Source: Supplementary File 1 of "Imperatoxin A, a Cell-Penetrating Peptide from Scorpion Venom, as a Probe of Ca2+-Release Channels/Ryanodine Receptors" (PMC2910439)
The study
Imperatoxin A (IpTxa) is a small, very basic peptide that activates ryanodine receptors, the calcium-release channels of the sarcoplasmic reticulum inside muscle cells. The authors apply the native toxin and a fluorescently tagged version to living, enzymatically isolated mouse ventricular myocytes, to examine how the toxin interacts with intact cells.

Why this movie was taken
It is a time-course of a myocyte exposed to toxin tagged with Alexa Fluor 546 (Alexa-IpTxa), perfused at 1 µM according to the methods. Confocal microscope, single panel: transmitted light in grey, with Alexa-IpTxa fluorescence presumably in red (no label in the frames). Some faint green is also visible; Fluo-3, a calcium dye, was present in some cells of this experiment, but whether it is here is not stated. The printed clock runs from 0 to 17.417 min, about 5 s per frame; the methods describe a different scan schedule. The exact moment toxin arrives is not marked. No scale bar.

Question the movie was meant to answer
How does the tagged toxin's fluorescence change over time in and around the myocyte, where, and how fast?

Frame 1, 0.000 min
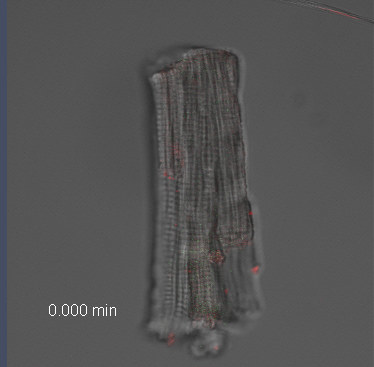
The preparation is a mouse ventricular myocyte, or perhaps a few still joined, since the stepped edges inside the outline resemble intercalated-disc borders. In such cells, depolarisation spreads down the T-tubules and opens L-type calcium channels. The entering calcium opens ryanodine receptors on the sarcoplasmic reticulum, the released calcium makes the sarcomeres shorten, and pumping it back into the reticulum relaxes them. From other work, imperatoxin A binds the cytosolic side of the ryanodine receptor and favours long subconductance openings, so a toxin added outside must first cross the sarcolemma. The experiment asks whether Alexa-IpTxa does so, or stays on the surface or in the T-tubules, which are continuous with the bath.

At clock zero the myocyte is elongated, with regular cross-striations and lengthwise myofibrils, so its contractile apparatus is ordered and not in hypercontracture. A rounded bleb at the lower end suggests local membrane damage, probably from isolation. Presumed Alexa-IpTxa signal is sparse: small patches at the step borders, side and lower end, with weak speckle inside. This could be early toxin binding to membrane or debris, or autofluorescence. The bath shows no obvious signal, and the faint second-channel speckle, strongest in a lower strip, cannot be assigned to Fluo-3. This is the baseline for judging uptake.

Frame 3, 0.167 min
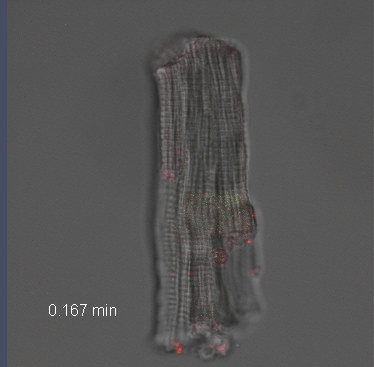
The myocyte is probably beating, with calcium transients driving sarcomere shortening. The ends lie farther apart than at clock zero and the cut step bulges sideways, while the striations stay ordered. This fits relaxation from a shortened state rather than growth or hypercontracture, although cell movement could contribute.

Second-channel speckle leaves the lower strip, appears in the upper body at 0.083 min, and by 0.167 min fills a mid-cell band with an abrupt upper edge. I can now revise the earlier note: this behaviour favours Fluo-3 reporting calcium. Because the scan builds each image line by line, a brief whole-cell transient would look like a band; a travelling calcium wave remains possible. The left-hand myofibril strip does not show it, perhaps because it belongs to a separate, quiet or unloaded cell.

Presumed Alexa-IpTxa still sits mainly in patches at steps, edges and the lower end. Extra left-side patches at 0.083 min vanish, probably through movement or focus, so toxin entry is not shown.

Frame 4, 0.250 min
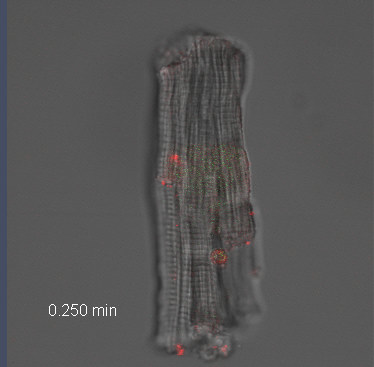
The myocyte is probably firing another calcium transient and twitching. The presumed Fluo-3 band now begins higher in the body than at 0.167 min, again with an abrupt upper edge and a gradual fade below. That profile fits fast calcium release through ryanodine receptors and slower reuptake, drawn out by a downward line scan, more than a creeping wave. In both frames the right flank steps outward where the band begins, as expected if sarcomeres there are shortening and thickening the cell. The sideways bulge at 0.167 min is therefore better read as contraction caught mid-scan than as relaxation.

The upper left step now sits nearer mid-cell, probably pulled by its active neighbour, since that strip still shows little calcium signal. Presumed Alexa-IpTxa patches brighten there, as they did briefly at 0.083 min, so contraction may be moving them into focus. The round body beside the cleft brightens in both channels, but one frame cannot establish accumulation. The interior and bath show no sustained toxin rise.

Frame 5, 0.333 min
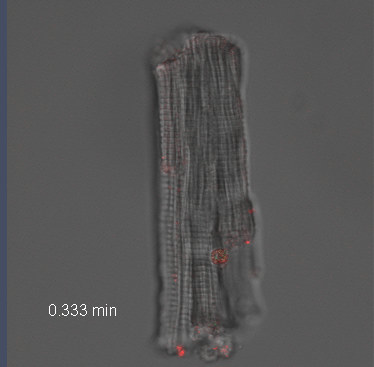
The myocyte is between beats. The presumed Fluo-3 band of 0.250 min is gone throughout the main body, and the right flank no longer steps outward where it began, so the sarcomeres there have probably relaxed. Known recovery relies on SERCA pumping calcium back into the sarcoplasmic reticulum, while sodium-calcium exchange expels some. Full clearing within about 5 s, with ordered striations, gives no sign of sustained calcium overload, although one resting frame cannot exclude a subtle ryanodine receptor leak.

The upper left step has shifted back toward the upper end, and its presumed Alexa-IpTxa patches have faded. That reversal supports contraction moving them through the focal plane rather than toxin accumulating. The round body beside the cleft stays bright in both channels while its neighbour rests, so its signal is not tied to the twitch; it may be a damaged, calcium-loaded fragment or autofluorescent debris. Weak toxin-channel speckle along the upper left strip and edges does not yet show entry.

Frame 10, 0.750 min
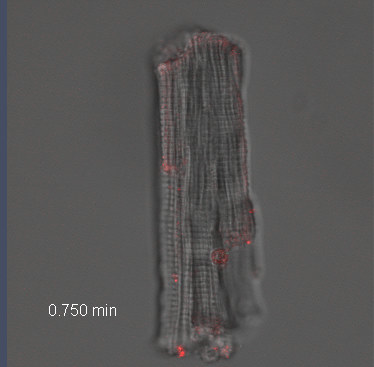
Alexa-IpTxa is now probably reaching the myocyte and binding its outer surface. Over about 25 s the signal climbs gradually along the upper end, right flank, upper left step and cut step, while faint speckle appears in the bath from about 0.583 min, as expected if perfused toxin is arriving. The cell stays still and relaxed, so this rise, unlike the earlier brightening at the upper left step, cannot be put down to twitching. A very basic peptide would be drawn to the negatively charged sarcolemma and exposed intercalated-disc membrane.

The upper left strip gains signal in step with its striations, which could mean toxin entering T-tubule mouths at the Z-lines or a grazing view of ridged sarcolemma. The main interior remains nearly dark, so entry into the cytosol is not shown.

No Fluo-3 band appears in these frames, though brief beats could fall between scans. The round body loses its second-channel signal and keeps a toxin-channel rim, suggesting a membrane-bound fragment losing dye or calcium.

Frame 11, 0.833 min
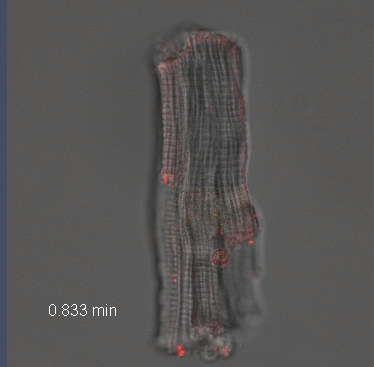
The myocyte fires another calcium transient and twitches, so it is still excitable while Alexa-IpTxa is apparently arriving. Presumed Fluo-3 signal returns across the mid-cell with an abrupt upper edge and fades toward the lower end. The right flank widens where the signal begins, as expected if ryanodine receptors have just released calcium and sarcomeres are shortening. The body above probably looks dark because it was scanned before the release. One beat cannot tell toxin-driven release from the cell's earlier rhythm.

The upper left step is again displaced toward mid-cell, but it lies just above the calcium edge. Its neighbour's visible release may therefore not be what pulled it; earlier movement in the left strip is possible.

Toxin-channel signal still follows the ends, flank and steps. Its faint speckle within the calcium band could be Fluo-3 bleed-through, so it is not evidence of entry. The round body regains slight second-channel speckle, which weakens my suggestion that it was losing dye.

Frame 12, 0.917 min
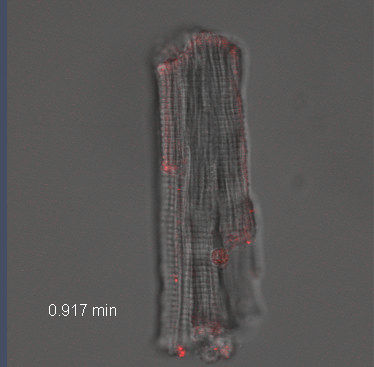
The myocyte has completed another beat and relaxed. The presumed Fluo-3 signal has left the mid-cell, the right flank has lost its outward step, and the upper left step has returned toward the upper end. Calcium has therefore been cleared within about 5 s, presumably mainly by SERCA, and the striations remain ordered. If Alexa-IpTxa is already acting on ryanodine receptors, it has not caused a visible sustained release.

With Fluo-3 quiet, the toxin-channel speckle in the mid-cell has also largely gone, which supports bleed-through or contraction as its source rather than entry. Signal persists along the upper end, right flank, cut step and striated upper left strip, as expected for toxin held at membrane. The main interior stays nearly dark.

The round body now looks filled with toxin-channel signal instead of rimmed. If it is a damaged fragment, toxin may be penetrating it, but a focal shift after the twitch could expose its stained surface.

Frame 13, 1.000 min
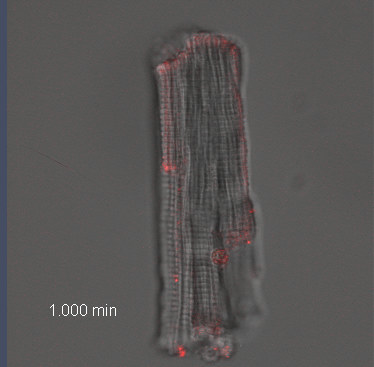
The myocyte is resting between beats while Alexa-IpTxa keeps binding at its outer borders: over these 5 s the signal gains roughly a fifth at the upper end, upper left strip and right flank, continuing its recent climb. The flank, steps and striations hold their positions, so movement does not explain the gain. No Fluo-3 band appears, and there is still no sign of sustained calcium release or contracture.

Toxin-channel signal keeps to the upper end, right flank, cut step and upper left strip. Below the left step, fine speckle follows a lengthwise line in both frames. It may mark toxin in a groove or narrow cleft beside the left strip, which would fit that strip being a separate cell, but a surface fold would look similar. The main interior remains nearly dark. Binding at exposed membrane therefore still explains the pattern better than entry into the cytosol.

The round body remains stained across its face, though patchily, while its neighbour is still. Signal on its curved surface or inside it would both fit, so penetration remains unproven.

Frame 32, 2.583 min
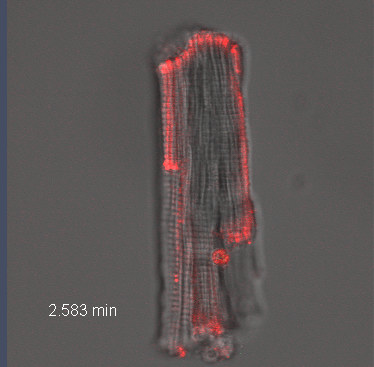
Alexa-IpTxa is accumulating on the myocyte's exposed membrane and has not visibly levelled off. Over about 95 s the signal rises about fourfold at the upper end, right flank and upper left strip and about fivefold near the lower end, while the faint bath signal gains only about 15%. The cell is therefore concentrating toxin, probably by electrostatic attraction to the sarcolemma. The brightest sites are ends and steps, where folded former intercalated-disc membrane may offer more binding area.

In the upper left strip, toxin signal sharpens into a repeat matching the striations and stops at the step. That strengthens the case for T-tubule mouths at the Z-lines, though ridged sarcolemma still fits. Diffuse signal extends a little inward from the cut step and lower end, but the central interior stays dark, so general cytosolic entry is not shown.

The cell keeps twitching. Presumed Fluo-3 bands appear beside and above the cut step at 1.667 and 2.250 min, and across the mid-body at 2.417, when the upper end swings sideways. The upper end also dips at 1.833 without a clear band. Each change is gone in the next scan and striations stay ordered, with no contracture. The round body also brightens.

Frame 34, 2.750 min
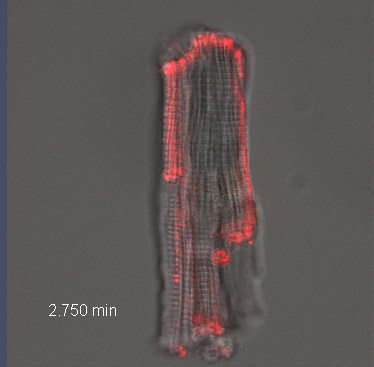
The myocyte fires two calcium transients in successive scans and recovers between them, so it stays excitable with toxin on its membrane. At 2.667 min presumed Fluo-3 signal fills the upper body and fades downward, while the upper left end is pulled sharply inward. By 2.750 min that region is dark, extended and regularly striated again, and a new band begins abruptly at mid-cell, where the left step is displaced again. The two positions probably reflect beats caught at different points in the scan, though a travelling wave is not excluded. Two beats do not show that toxin has raised the rate.

During the first twitch, Alexa-IpTxa signal spreads across the upper interior and disappears from most of the left strip; both changes reverse by 2.750 min. Stained membrane moving through focus explains this better than entry and exit, perhaps with some bleed-through. The strip's easy loss of signal favours a thin layer of surface staining and weakens my earlier case for T-tubules.

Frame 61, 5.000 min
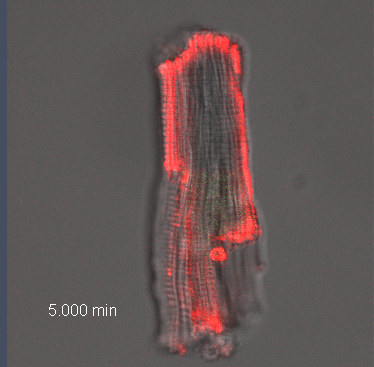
Alexa-IpTxa keeps accumulating on the myocyte's exposed membrane. In the resting scans from 3.167 to 4.667 min, signal thickens steadily at the upper end, right flank, steps and upper left strip, with no obvious plateau, although the brightest areas are now reaching display saturation. At the upper end it forms short blocks in line with the myofibrils, as expected if toxin coats the folded, finger-like membrane of a former intercalated disc.

The upper left strip fills inward along lengthwise lines, yet staining still drops sharply at its step. That favours a membrane border there, with the lower strip less exposed or belonging to another cell. The central upper interior stays dark, so general cytosolic entry is still not shown.

The cell fires irregularly. A strong presumed Fluo-3 band and bulging upper body mark a beat at 3.000 min. More than a minute without a clear transient follows, with only faint lower-body speckle near 4.3 min. At 4.750 the upper body contracts, and at 4.917 and 5.000 calcium signal fills the lower body, which shifts sideways. The extra toxin-channel speckle there is absent at 4.667 min, so movement or bleed-through explains it better than sudden uptake. The cell remains excitable, without lasting contracture.

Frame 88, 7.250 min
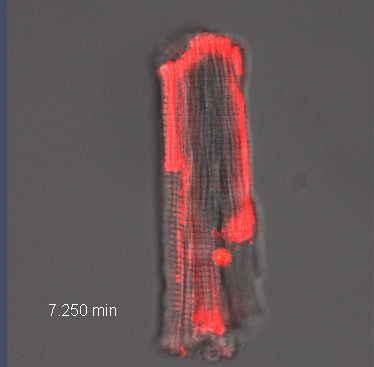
The myocyte goes through its longest run of activity so far. After isolated beats at 5.167, 5.417 and 6.000 min, every scan from 6.250 to 7.000 shows presumed Fluo-3 signal, shortening or both. At 6.333 the upper end is pulled inward; at 6.667 both ends are drawn in by about 5% of the cell's length while speckle lies at both ends; at 6.833 and 6.917 bands return above the cut step. The cell relaxes at 7.083, fires a strong band at 7.167 and is relaxed again at 7.250. Closely spaced beats or calcium staying raised between them would fit. Toxin acting on ryanodine receptors could contribute, but the cell was also active in every scan of the first 0.25 min, before toxin signal reached the bath.

Meanwhile Alexa-IpTxa broadens modestly inward in the resting scans. Signal thickens at the upper end, fills the upper left strip and extends in lengthwise lines inside both flanks. Toxin could be following T-tubule mouths or surface grooves, or slowly entering damaged margins; glow from bright membrane above or below focus would look similar. The central core stays dark, so general cytosolic entry is still not shown. Display saturation at the rim hides any plateau. Below the left step, scattered spots join into a more continuous line, which supports toxin spreading along a narrow cleft or groove.

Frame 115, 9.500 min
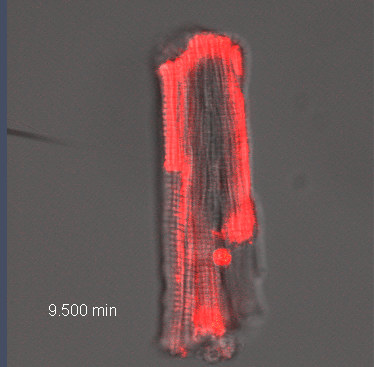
Alexa-IpTxa staining is still spreading slowly inward from the myocyte's margins, with no sudden entry. The upper left strip fills further, the rim thickens along the upper end and right flank, and the lower-end patch extends up the myofibrils, so the dark central core narrows but persists. This inward gradient fits toxin moving along T-tubules or grooves, or leaking in through damaged ends; glow from saturated membrane could also contribute.

Along the presumed cleft beside the lower left strip, the stained line becomes more continuous, with short side teeth at the sarcomere repeat. These teeth revive the case for T-tubule openings at Z-lines, although ridged sarcolemma remains possible.

The cell still contracts forcefully. At 7.333 and 7.417 min the whole upper end is drawn toward mid-cell with presumed Fluo-3 speckle, a band crosses the upper mid-body at 7.500, and the cell is relaxed by 7.583. After a quiet stretch, the upper end is pulled in again at 8.500, the cut step flares with calcium signal at 8.667, and the lower end is drawn up sharply at 9.083. Weaker speckle at the lower end at 8.750 and 9.167, in the scans after those events, is probably their tail, though local release near the damaged end would also fit. All reverse, and none shows a toxin effect.

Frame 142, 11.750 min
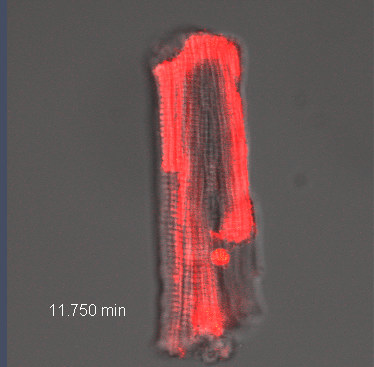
Alexa-IpTxa is still creeping inward from the myocyte's borders, slowly and without a step. At rest, the stained shoulders along both upper flanks widen, the upper-end cap deepens, and the lower-end patch extends up the myofibrils. The dark core has narrowed by about a fifth since 9.750 min but survives. Faint crosswise rows at the core's edges match the sarcomere repeat, but they are no clearer than the transmitted-light striations beneath them, so they add little to the case for T-tubules. Slow diffusion along tubules with binding to their charged walls, and staining of the cytosol near the margins, both still fit; sarcolemmal crossing remains unproven. The left step still bounds the staining sharply, as expected of a membrane border.

From about 11.167 to 11.417 min the bath signal, fairly steady since about 1 min, falls by roughly a quarter and its speckle thins, while the cell shifts slightly sideways. This could mean less toxin is arriving, perhaps after a change of perfusate, although no label marks one. The core's signal does not fall lastingly with it.

The cell still twitches irregularly. At 10.250 min the upper myofibrils look wavy, the upper end dips at 9.917 and 10.417, the lower end is drawn up at 10.667, and a presumed Fluo-3 band crosses the mid-body at 11.167. All reverse, and striations stay ordered, so there is no lasting contracture.

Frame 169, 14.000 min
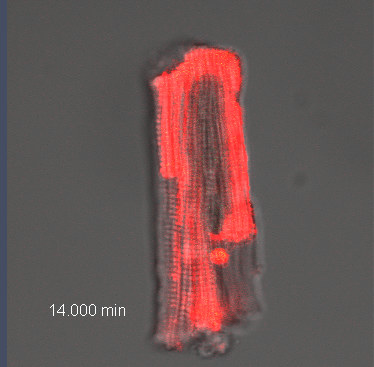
The myocyte contracts repeatedly through this interval rather than resting. From 11.833 to 12.000 min, three scans in a row show both ends drawn in, by up to about 5% of the cell's length, with weak presumed Fluo-3 speckle at the upper and lower ends and along the core. It relaxes at 12.083, twitches again at 12.583 and 13.417, and at 13.917 begins another shortening that deepens at 14.000. Then the upper end, left step and lower end all lie toward mid-cell while the cut step barely shifts, as expected if sarcomeres shorten along the cell. The speckle lacks the abrupt edge of earlier bands, which suggests calcium raised throughout the scan or closely spaced beats. Speckle also reaches the upper left strip, which weakens my earlier idea that it is quiet or unloaded, though bleed-through is possible. At 14.000 a long beat and the start of contracture cannot be told apart.

In the resting scans Alexa-IpTxa keeps filling inward: core signal rises by roughly a quarter between 11.750 and 13.667 min, although the bath signal is declining. Uptake inside is slow but has not stopped, while rim saturation hides any further surface binding. The extra toxin-channel signal in the core at 14.000 coincides with calcium release and movement, so it does not show sudden entry.

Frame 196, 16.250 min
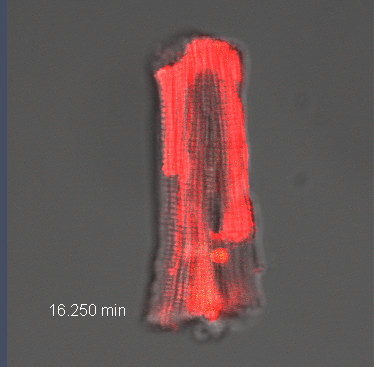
The contraction of 14.000 min lasts longer than a single beat but is not a contracture. The myocyte stays shortened, by about 4 to 6%, through 14.250 min, with weak presumed Fluo-3 speckle across the upper end, core and lower body. At 14.333 the upper end re-extends while a new band starts abruptly near the left step, which is pulled toward mid-cell. The upper body contracts again at 14.417 and 14.667, and the lower end is drawn up at 14.917. Closely spaced beats on raised resting calcium would fit; toxin-driven ryanodine receptor leak, damage or laser stress could each promote this.

The cell then looks largely relaxed from about 15.083 to 16.000 min. At 16.167 the upper body shortens with speckle near the left step, and at 16.250 the lower end is drawn far up and flares sideways as calcium signal returns there, while the upper end has already re-extended. Calcium release and relaxation therefore still work after about 15 min of probable toxin exposure.

At rest, Alexa-IpTxa keeps advancing slowly: core signal rises by about a third between 13.667 and 15.750 min and the dark centre narrows a little, though the bath signal continues to fade. Toxin already bound at the margins may be redistributing inward, along T-tubules or by limited entry; glow from the saturated rim could contribute. Extra signal beside the lower right end at 16.250 coincides with the twitch, so movement may explain it.

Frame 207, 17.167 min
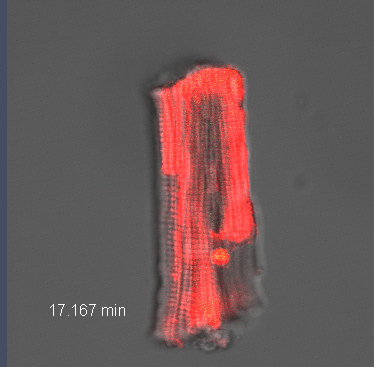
The myocyte enters another sustained run of activity, like those at 6.250, 11.833 and 13.917 min. It is relaxed from 16.333 to 16.500 min. At 16.583 a presumed Fluo-3 front begins below the upper end and the left step is pulled toward mid-cell. From 16.667 to 17.000 weaker speckle persists across the upper end and core, both ends stay drawn in by roughly 3 to 7% of the cell's length, and the myofibrils buckle at 16.833. At 17.083 the upper end partly re-extends while calcium signal fills the mid and lower body, and by 17.167 it is drawn in sharply. Closely spaced beats with incomplete relaxation would fit, as would raised calcium between beats.

Imperatoxin-driven ryanodine receptor leak could cause this, but so could calcium entry through damaged membrane, laser stress, cell decline or a change in bathing solution: the remaining bath signal vanishes by 16.917 as the transmitted background brightens, though this comes after the activity has begun. Without a control, the movie cannot choose. Striations remain ordered, so this is not hypercontracture.

At rest up to 16.500 min Alexa-IpTxa still edges inward, although the core stays much darker than the rim. Staining then persists without visible bath signal, so most of it is bound or trapped rather than free in solution. The shorter stained cap and core at 17.167 follow from shortening.

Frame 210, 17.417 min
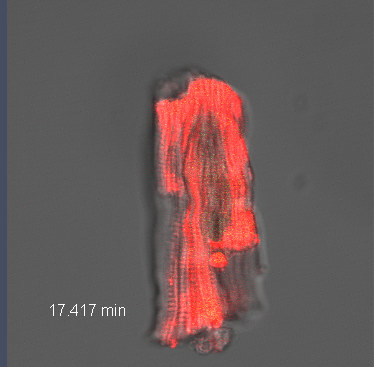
The myocyte still relaxes between contractions, but the movie ends with it strongly shortened. By 17.250 min the upper end has re-extended, so the contraction at 17.167 was reversible, and a new presumed Fluo-3 front begins near the left step. At 17.333 weak speckle spans the cap and core, and the upper end sits slightly inward. At 17.417 the upper end and left step are pulled far toward mid-cell, the myofibrils bow and presumed Fluo-3 fills the core. Frequent beats or raised calcium between them both fit; recovery from this last contraction, and any toxin role, cannot be judged.

The bowing opens a sharp border between the upper left strip and core, favouring a cleft or separate cell. Alexa-IpTxa signal drops out midway along that strip, as expected if a thin stained surface leaves focus.

Overall, toxin coats exposed membrane within minutes, then creeps inward slowly; the core remains comparatively dark, so passage into the cytosol is not demonstrated.

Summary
Ventricular myocytes contract when calcium released through ryanodine receptors drives sarcomere shortening; pumping the calcium back relaxes them. Here a myocyte, or perhaps a few still joined, keeps twitching while taking up presumed Alexa-IpTxa. At 0 min the toxin channel shows only scattered patches. Faint bath speckle appears at about 0.5 to 0.6 min, and by 0.750 the signal rises on the ends, right flank and steps, probably because the basic peptide binds negatively charged membrane. These sites brighten strongly by 2.750 min. The staining then broadens inward for the rest of the movie: the dark core narrows and its resting signal nearly doubles between 11.750 and 16.417 min, although the bath signal fades from about 11.2 min and is gone by 16.917.

Transient bands in the second channel, presumably Fluo-3, accompany irregular twitches. Activity fills every scan of the first 0.25 min, before toxin signal reaches the bath, and clusters again at 6.250 to 7.000, 11.833 to 12.000, 13.917 to 14.417 and from 16.583 min. The earlier runs all end in relaxation, so the cell still releases and clears calcium after many minutes of probable toxin exposure. The movie ends at 17.417 with the cell strongly shortened but striated. Whether toxin shaped these runs is unknown.

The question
The movie answers this partly. Fluorescence rises at exposed borders within the first minute (0.750 min), becomes strong there by 2.750, and spreads slowly inward through the last resting scans near 16.5 min. The bath stays faint, so the preparation concentrates toxin, and the cell keeps its staining when the bath signal disappears. The core remains comparatively dark at 17.417 min, and no sudden whole-cell entry appears.

Toxin arrival is unmarked, the late bath fall could be a perfusion or imaging change, and much of the rim reaches display saturation, so the movie gives neither a true uptake rate nor a surface plateau. One focal plane cannot separate surface membrane, T-tubules and cytosol. Striated staining at the margins fits T-tubules, but passage across the sarcolemma and binding to ryanodine receptors are not shown, although other work describes these toxins as able to cross membranes (PMC10208580).

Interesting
First, toxin fills the core from the sides and ends over minutes and had not stopped when last seen at rest. Mouse T-tubule mouths are narrow and convoluted and slow solute entry (PMC6251183), so restricted access with binding to tubule walls could explain this. Slow leakage through damaged ends, passage through membrane or glow from the bright rim also fit. My confidence in the pattern is high, in its cause low. Z-stacks with an inert dextran, and detubulated cells, would help.

Second, staining stops at the left step, leaving most of the strip below pale even at 17.417 min. This may be a cell border, with the neighbour covered, out of focus or binding less toxin. I am moderately confident in a border. A membrane dye and connexin-43 or N-cadherin staining would test it.

Third, contractions come in runs lasting up to about 50 s, often with the cell staying partly shortened and weak calcium signal spread along it. The final run is the strongest, but similar activity was under way at clock zero, which argues against toxin as the sole cause. Toxin-induced calcium leak could still lengthen the runs, as could membrane damage, laser stress or solution changes; confidence in a toxin effect is low. Fast line scans at fixed pacing, with vehicle, unlabelled toxin and an inactive mutant, would separate these.

